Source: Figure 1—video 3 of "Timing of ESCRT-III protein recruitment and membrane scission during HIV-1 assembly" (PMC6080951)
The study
The authors film HIV-1 virus-like particles, built from the viral protein Gag, assembling at the plasma membrane of living human cells. They ask how cellular ESCRT-III proteins and the ATPase VPS4 relate in time to membrane bending and to separation (scission) of the particle from the cell.

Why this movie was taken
It follows VPS4A together with Gag in HEK293T cells transfected with untagged Gag, Gag-pHluorin and mCherry-VPS4A. Top: Gag-pHluorin, a pH-sensitive GFP, dimmer at lower pH. Bottom: mCherry-VPS4A in the same field. Both are shown in grey. CO2 in the flowing medium is switched between 0 and 10% every 10 s to swing the cytoplasmic pH; a particle cut off from the cytoplasm should respond less. TIRF microscopy, which lights only the region near the glass. The printed clock runs from 00:00 to 43:19 (apparently min:s). The Methods give 2.5 s between image pairs, but the clock suggests a longer step, so the interval is unsure. No scale bar.

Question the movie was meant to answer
Does VPS4A signal change at sites of Gag assembly, and if so where, when and for how long relative to the Gag signal and its response to CO2?

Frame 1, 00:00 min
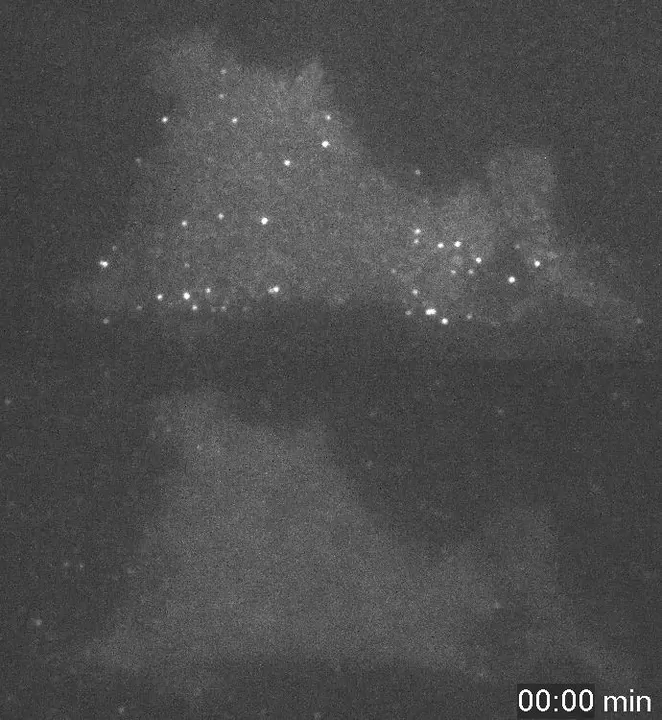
HIV-1 Gag is made in the cytosol and binds the inner face of the plasma membrane, where a few thousand copies pack into a curved shell that pushes the membrane outward into a bud. From other work, Gag's p6 tail recruits early factors such as TSG101 and ALIX, these bring ESCRT-III filaments to the bud neck, and the ATPase VPS4 remodels those filaments around the time the neck is cut. The CO2 pulses test that cut: while the neck is open, protons reach the pHluorin inside the bud, so Gag should dim and recover with the cytoplasm; a severed particle should respond less.

Assembly is already under way at the start. Gag forms a dim haze across the adherent footprint, probably cytosolic and membrane-bound protein not yet in particles, plus a few dozen compact spots, several near the cell's edges. Their wide range of brightness suggests different amounts of Gag, though one frame cannot separate growing buds from finished or released particles. VPS4A is spread diffusely through the same footprint with no clear concentration at the bright Gag spots, as expected if it sits mostly in a soluble pool and visits buds only briefly. Its few faint specks lie partly outside the cell, so they are not evidence of recruitment.

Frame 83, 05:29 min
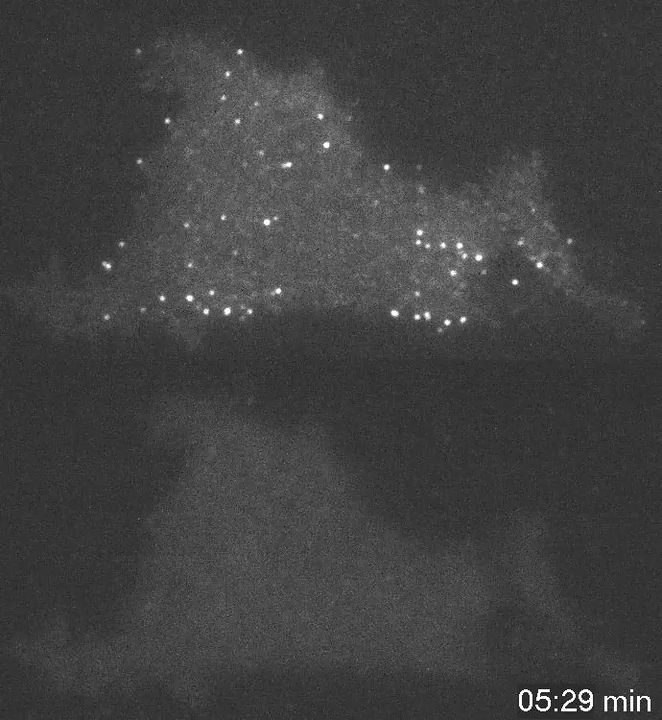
Gag is still building particles at the membrane while older assemblies persist: most of the bright spots from the start hold their places relative to one another, and about a dozen more begin. New spots typically take about three minutes for most of their rise, as expected if membrane Gag keeps joining a growing shell. One on the upper margin goes from undetected to bright within about a minute and then creeps up, so it may have arrived partly built in the evanescent field.

The Gag haze dims and recovers every 20 s, exactly the CO2 cycle, so the pH swing reaches the cytosol. Most unsaturated starting spots swing with it, as expected of buds still open to the cell. A few, including one in the left mid-body and the one beside the narrower lobe, hardly respond and were probably severed already.

VPS4A makes a brief visit at 03:36–03:44 to a Gag spot in the upper body. Over the next minute that spot loses its CO2 response while staying bright, as expected if its neck had closed. Another spot near the upper right margin has a speck at 03:36 yet keeps growing and responding. The diffuse VPS4A fades, probably from bleaching. The cell also spreads a thin skirt at its lower left, visible with both proteins, so this is changed contact with the glass.

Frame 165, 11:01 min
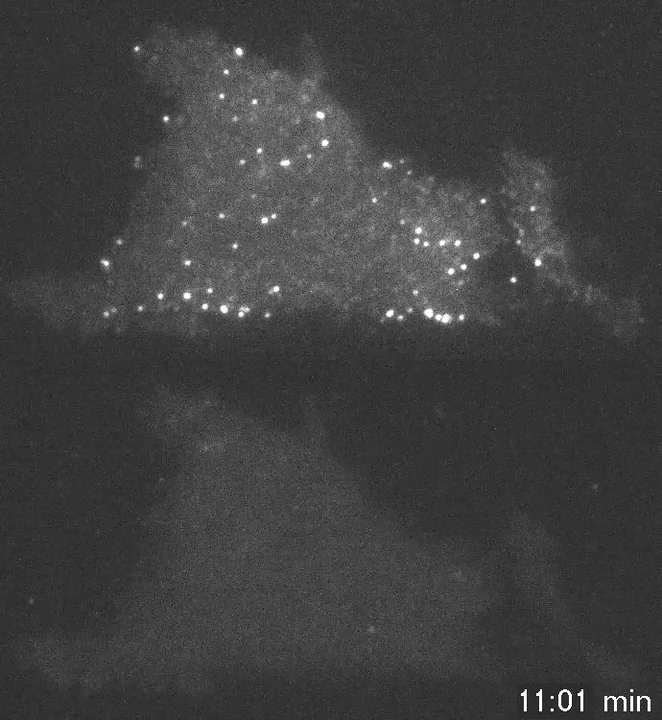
Gag keeps assembling in place, and a few assemblies now prove mobile. Inside the footprint, several faint or undetected spots strengthen over about three minutes without moving, which fits Gag joining growing shells. Near the upper right margin, a faint spot seems to drift toward a bright neighbour until the two merge optically, so brightness there need not mean growth. Another spot on the sloping margin brightens within about a minute, stays several minutes, then is gone by 11:01. It may be a released particle diffusing away, or a bud lifted from the evanescent field.

The membrane between the main body and narrower lobe loses contact with the glass, opening a gap in both proteins' signals, while a thin protrusion extends from the top edge.

The Gag haze still swings with the 20 s CO2 cycle, and two particles stop following it: one on the left margin at about 06:00 and one at the lower left at about 10:00. Both stay bright, as expected if they were cut off from the cytosol, but no strong VPS4A visit accompanies either, so weak or shorter recruitment may escape detection. A VPS4A speck does persist for almost two minutes, to 10:17, on the lobe's edge facing the opening gap. No compact Gag spot is there, so it probably marks another membrane structure.

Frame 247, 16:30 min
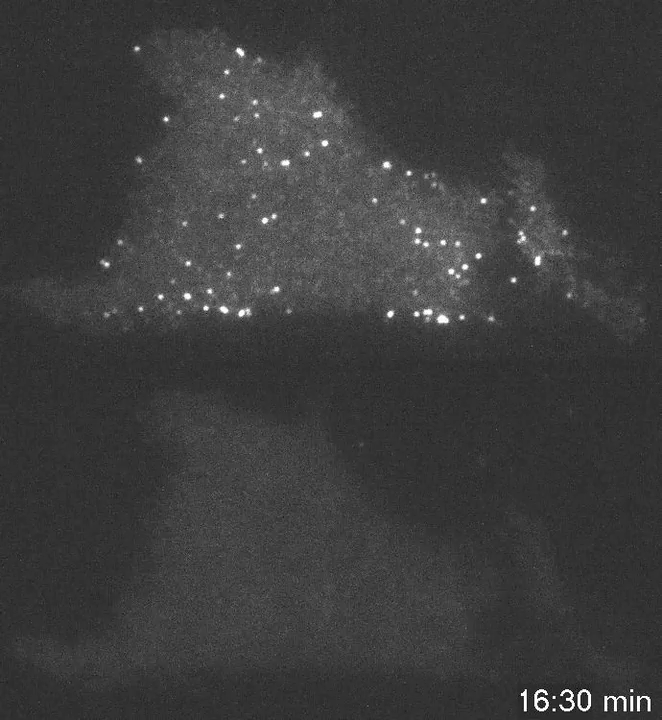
Gag assembly continues more slowly in the main body, with new particles now joining the narrower lobe as well. One spot in the upper body is detectable by about 12:30 and still strengthening in place at 16:30, as expected for a shell gaining Gag. The narrower lobe gains several spots, though late arrivals may be particles that moved into the evanescent field.

Some assemblies near the margins move. A bright spot near the upper right edge elongates, rounds up, then elongates in another direction, probably because two close particles shift past each other. Spots along the sloping margin also rearrange, as buds on ruffling membrane or tethered released particles could.

VPS4A visits two Gag spots. At about 14:50 it appears for under half a minute on a lower-body spot that is still gaining Gag. That spot goes on growing and keeps its full CO2 response, so this visit did not cut it off. At 15:14–15:30 it lights an old bright spot near the lower margin, and shows again there at 15:54. That spot's Gag signal is saturated, so its response cannot be read. Repeated VPS4 visits to one particle are known from other work (PMC7551432). Elsewhere VPS4A stays diffuse and fading.

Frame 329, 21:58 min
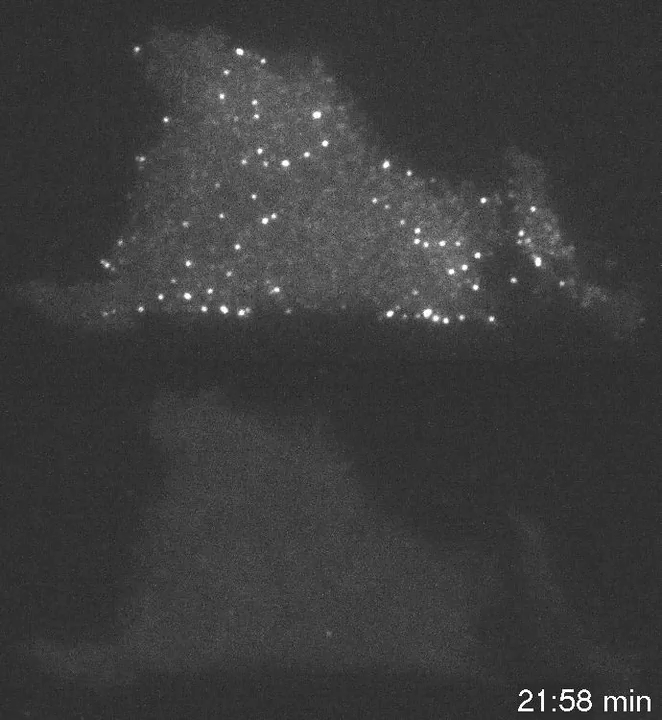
Gag assembly is down to a few additions on a largely settled population: about six spots begin growing, against a dozen in each of the first two intervals, and most bright spots in the main body keep their places. A faint spot in the upper body strengthens in place; another becomes detectable by about 20 min but stays weak. By contrast, a spot in the crowded region beside the gap goes from undetected at 18:14 to bright at 19:18 and then stays, so it may have arrived rather than grown there. Along the lower margin, a bright cluster resolves into separate spots while its neighbour brightens, suggesting that particles regrouped.

VPS4A now meets several finished-looking particles. At 17:38 it flashes on a sloping-margin spot and at 18:02 on a mid-body one, each for roughly 10 s. Within a minute the first loses most of its CO2 response and the second nearly all, without losing brightness at once, as expected if ESCRT had closed their necks. A stronger visit at 17:38–17:46, to an upper-body spot, leaves most of the response intact, so VPS4 arrival and scission are not always coupled. An upper-margin spot stops responding at about 20:40 with no clear VPS4A. The speck at 21:58 has no Gag partner.

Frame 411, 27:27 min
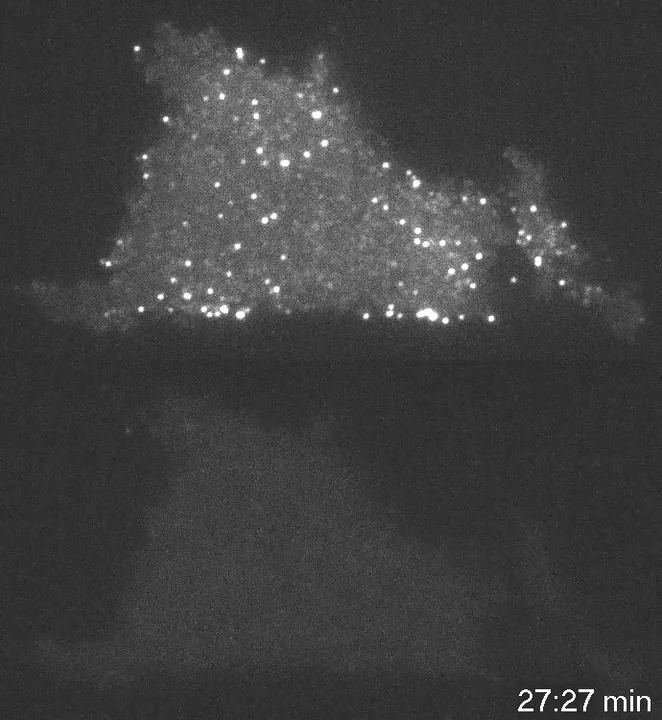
Membrane Gag is seeding and enlarging particles at a quicker pace again. On the sloping margin, a spot weak at about 22:00 keeps strengthening in place and ranks among the brighter ones by 26:31. In the lower body, a faint new spot emerges over the same minutes and stays put. Both fit shells gaining Gag over a few minutes. By contrast, a spot on the upper right edge, absent at 25:43, is already bright at 26:31, so it probably arrived or tilted into the evanescent field.

Along the lower margin, spots join and crowd together, so brighter clusters there may reflect particles gathering as well as growing.

VPS4A remains mostly diffuse. A faint speck at 22:59 falls on a body spot whose CO2 response collapses within half a minute but partly returns about two minutes later, so this is not a clean scission. A clearer one at 24:35–24:43 sits against the bright pair on the upper margin, whose saturated Gag signal hides any change. Other specks at 24:39 and 27:27 match no clear Gag spot, the latter lying outside the cell. The haze keeps swinging every 20 s with the CO2, around a mean that has slowly risen since the start, so membrane and cytosolic Gag is probably still accumulating.

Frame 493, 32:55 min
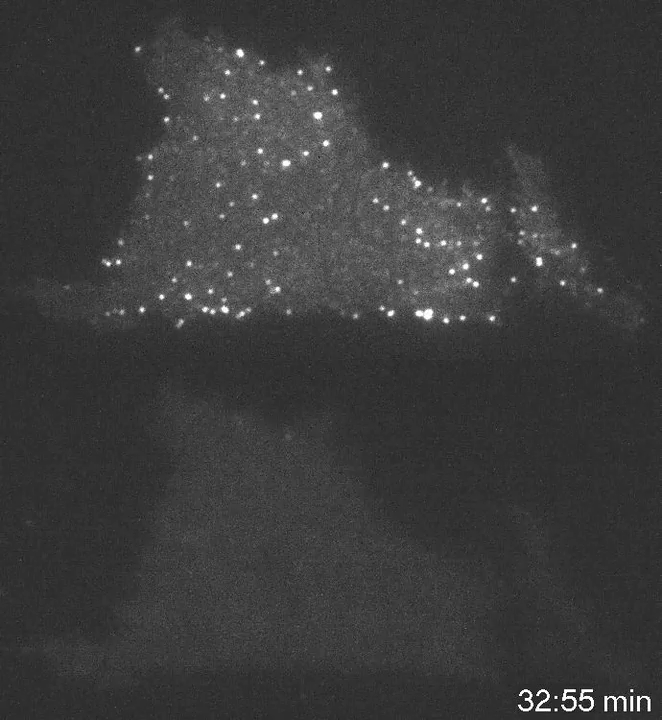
Gag is still assembling, but much of the visible change now comes from particles moving with the cell's edges. In the lower body, a barely detectable spot strengthens in place from about 30:15, which fits a shell gaining Gag over minutes. Most interior spots hold position, as expected of membrane-held buds or particles. The left margin draws slightly inward and two spots move with it, suggesting that they remain attached to membrane or tethered there. On the lower margin, one bright assembly breaks into weaker, elongated signal by 31:59, probably as clustered particles separate or tilt, while another cluster becomes more compact.

VPS4A makes two visits to established spots. At 30:28–30:36 it touches one just inside the sloping margin, which keeps its CO2 response. At 32:05–32:13 it returns strongly to the lower-body spot it had visited at 14:50. Within about 40 s that particle's response falls from about four fifths of the haze's to a third, and its Gag signal drops by about a fifth. Here VPS4A arrives some 15 minutes after Gag stopped rising quickly, and just before the cytosol stops controlling the particle's pH, as expected of scission. A mid-body spot also loses its response at about 32:00, with only a doubtful speck. The speck at 32:55 lies beside, not on, a Gag spot.

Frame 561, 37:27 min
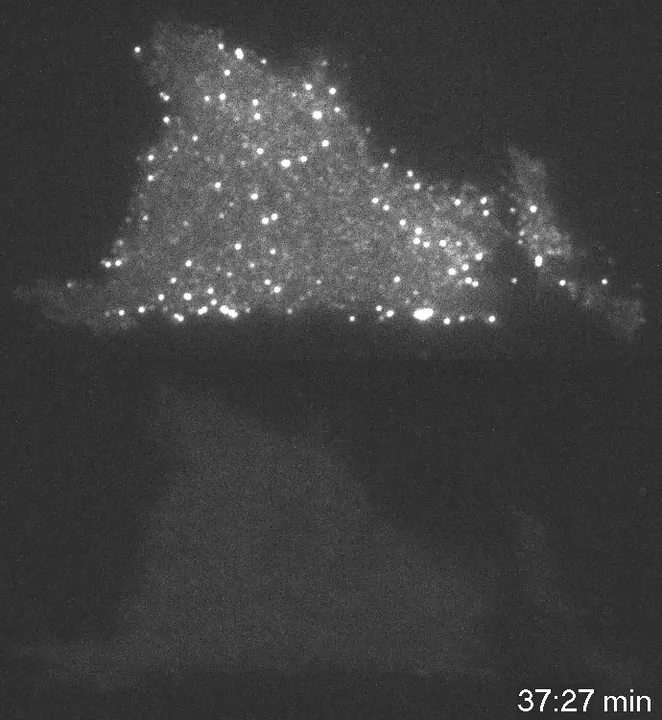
Gag keeps adding a few particles, mostly at the cell's edges, while the interior population stays nearly fixed. On the upper right margin, a spot barely detectable at about 33 min more than doubles in place by 35:11, and a faint spot in the left body becomes clearer over the same minutes. Both fit shells still gaining Gag. Weak spots also appear one after another along the concave part of the sloping margin, where budding or particles moving with the membrane edge could explain them.

On the lower margin, neighbouring assemblies close up into one elongated bright patch, so its brightness probably reflects crowding. In the narrower lobe, one bright spot fades and another near its tip shifts.

VPS4A, now diffuse and at about half its starting level, makes no strong visit to an established Gag spot in these minutes. Its brief specks at 35:11 and 35:51 lie mostly over membrane without a distinct Gag spot, so VPS4A also comes and goes at other structures. The Gag haze goes through its full swing every 20 s, so its high level at 37:27 is one CO2 phase and not growth.

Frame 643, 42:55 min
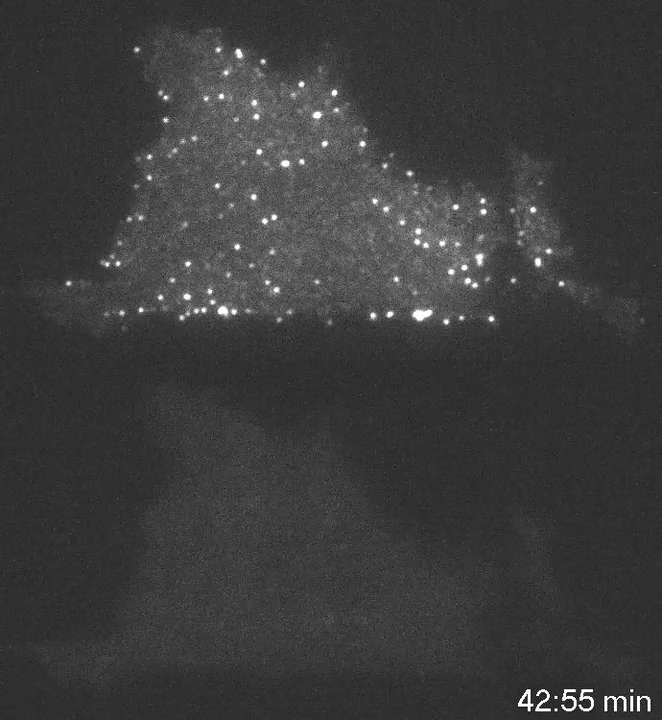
Gag assemblies are now changing mostly at the cell's edges, while most interior spots keep their places, as expected of buds or finished particles held at the membrane. In the concave part of the sloping margin, a weak spot becomes clear by about 40:45 and shifts along the edge as it strengthens, so it is more likely a particle carried closer to the glass than a shell growing in place. Farther along that margin, a bright spot holds until 40:07 and then fades, and another vanishes beside the narrower lobe. Release or movement out of the evanescent field could explain either loss. On the lower margin, an elongated cluster becomes compact, probably through crowding.

VPS4A now makes two visits to established spots. At 38:30–38:38 it returns to the spot just inside the sloping margin that it had touched at 30:36. This time the spot's CO2 response disappears within the next half minute while its Gag stays bright, as expected if the neck closed on the second visit. At 38:54–39:26 it builds up and declines on an old bright spot in the crowded region. Gag there is saturated, so that particle's response cannot be read. From about 42:20 a VPS4A speck in the lower body has no Gag partner.

The haze swings every 20 s with the CO2, so general dimming at 42:55 is not particle loss.

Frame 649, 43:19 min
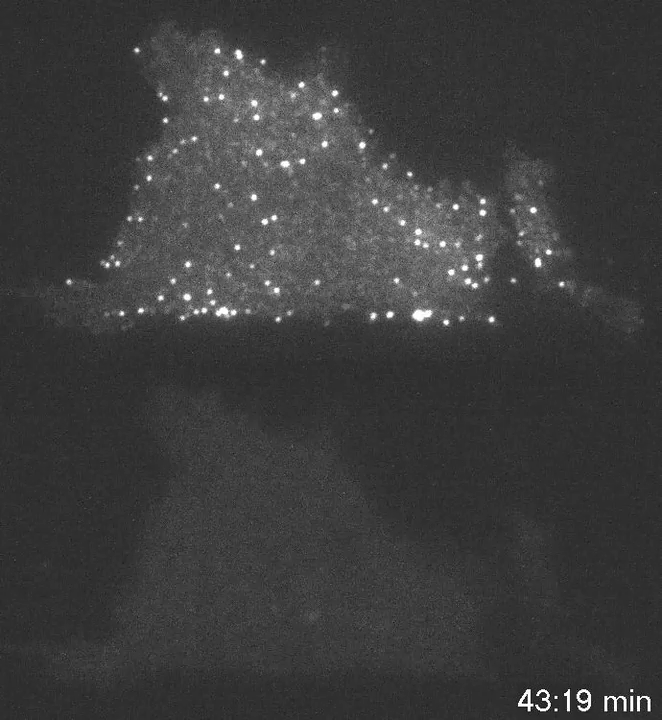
Gag assemblies show no clear net growth in these last 24 seconds, as expected if a shell takes minutes to fill: nearly all interior spots and the larger clusters on the lower margin stay in place. Only weak signal along the sloping margin shifts slightly, probably as the membrane edge ruffles. The Gag haze rises at 43:03 and falls again by 43:11, one turn of the 20 s CO2 cycle that has run through the whole movie, rather than a change in protein amounts. One cycle is too short, and many bright spots too saturated, to tell here which particles are severed.

VPS4A shows a small speck in the lower body, already present at 42:55, clear at 43:03, close to the background at 43:11 and visible again slightly farther left at 43:19. No distinct Gag spot lies at the matching position. If it is one object, its drift suggests a mobile structure, perhaps an endosome, where VPS4 is known to act, rather than a fixed bud. It also lasts longer than VPS4A's visits to Gag spots, which were gone within about half a minute.

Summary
Gag made in the cytosol binds the inner face of the plasma membrane and packs into curved shells that push outward as buds. From other work, ESCRT-III filaments and VPS4 then act at the neck to separate the particle. At 00:00 this cell already carried about three dozen Gag spots; by 43:19 the number had roughly tripled, in the main body, then the narrower lobe, and later mostly along the edges. Shells growing in place typically took about three minutes for most of their rise; others appeared within about a minute and probably moved into the evanescent field. Most interior spots stayed put, while marginal ones shifted, clustered or vanished. The cell spread a thin skirt by 05:29, and a gap in glass contact had opened beside the narrower lobe by 11:01. The Gag haze swung every 20 s, exactly with the CO2, around a rising mean, so the pH test worked and Gag kept accumulating. Diffuse VPS4A fell by about half, probably by bleaching, and appeared briefly on single Gag spots.

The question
VPS4A does come to Gag assembly sites, briefly. It shows on about ten established or growing spots for roughly 10–40 s each, for example at 03:36–03:44, 15:14–15:30, 17:38–17:46, 32:05–32:13 and 38:54–39:26, and then leaves; no spot keeps it. Strong VPS4A specks fall on Gag spots about three times as often as on nearby displaced positions (9 against about 3), so most strong overlaps are not chance, though a few may be. Most VPS4A specks have no Gag partner. At five spots (visits at 03:44, 17:38, 18:02, 32:05 and 38:38) Gag followed the CO2 before the visit and lost most or all of that response within about a minute, as expected of scission. These visits came after Gag had largely accumulated; for two they came about 17–19 minutes after growth began. Visits at 03:36, 14:50, 17:38–17:46 and 30:36 left the response largely intact, and several spots stopped responding with no clear VPS4A, perhaps because weak recruitment was lost in the background. The brightest Gag spots are saturated, so their response cannot be read. The order of VPS4A departure and scission within those tens of seconds is also too fine for the 20 s pH cycle to settle.

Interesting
1. Two Gag spots received VPS4A twice. The lower-body one was visited at 14:50 and 32:05, the one just inside the sloping margin at 30:36 and 38:38, and each lost its CO2 response only after the second visit. A failed first attempt at scission would explain this, and repeated ESCRT recruitment is known from other work (PMC7551432); chance overlap of one early speck is not excluded. More cells with unsaturated Gag would test it.

2. One Gag spot sits in the gap beside the narrower lobe from 00:00 to 43:19 and hardly responds to CO2 from the start, although the haze does. It was probably already severed, either stuck to the glass or tethered. A membrane dye would show whether a fibre holds it.

3. Gag spots gather along the lower margin, forming bright clusters by 27:27–43:19. Edge-biased budding or collection of particles there by membrane movement could explain this. The clustering is clear, its cause is not. Tracking each particle from first appearance, with actin inhibited in a parallel cell, would test it.

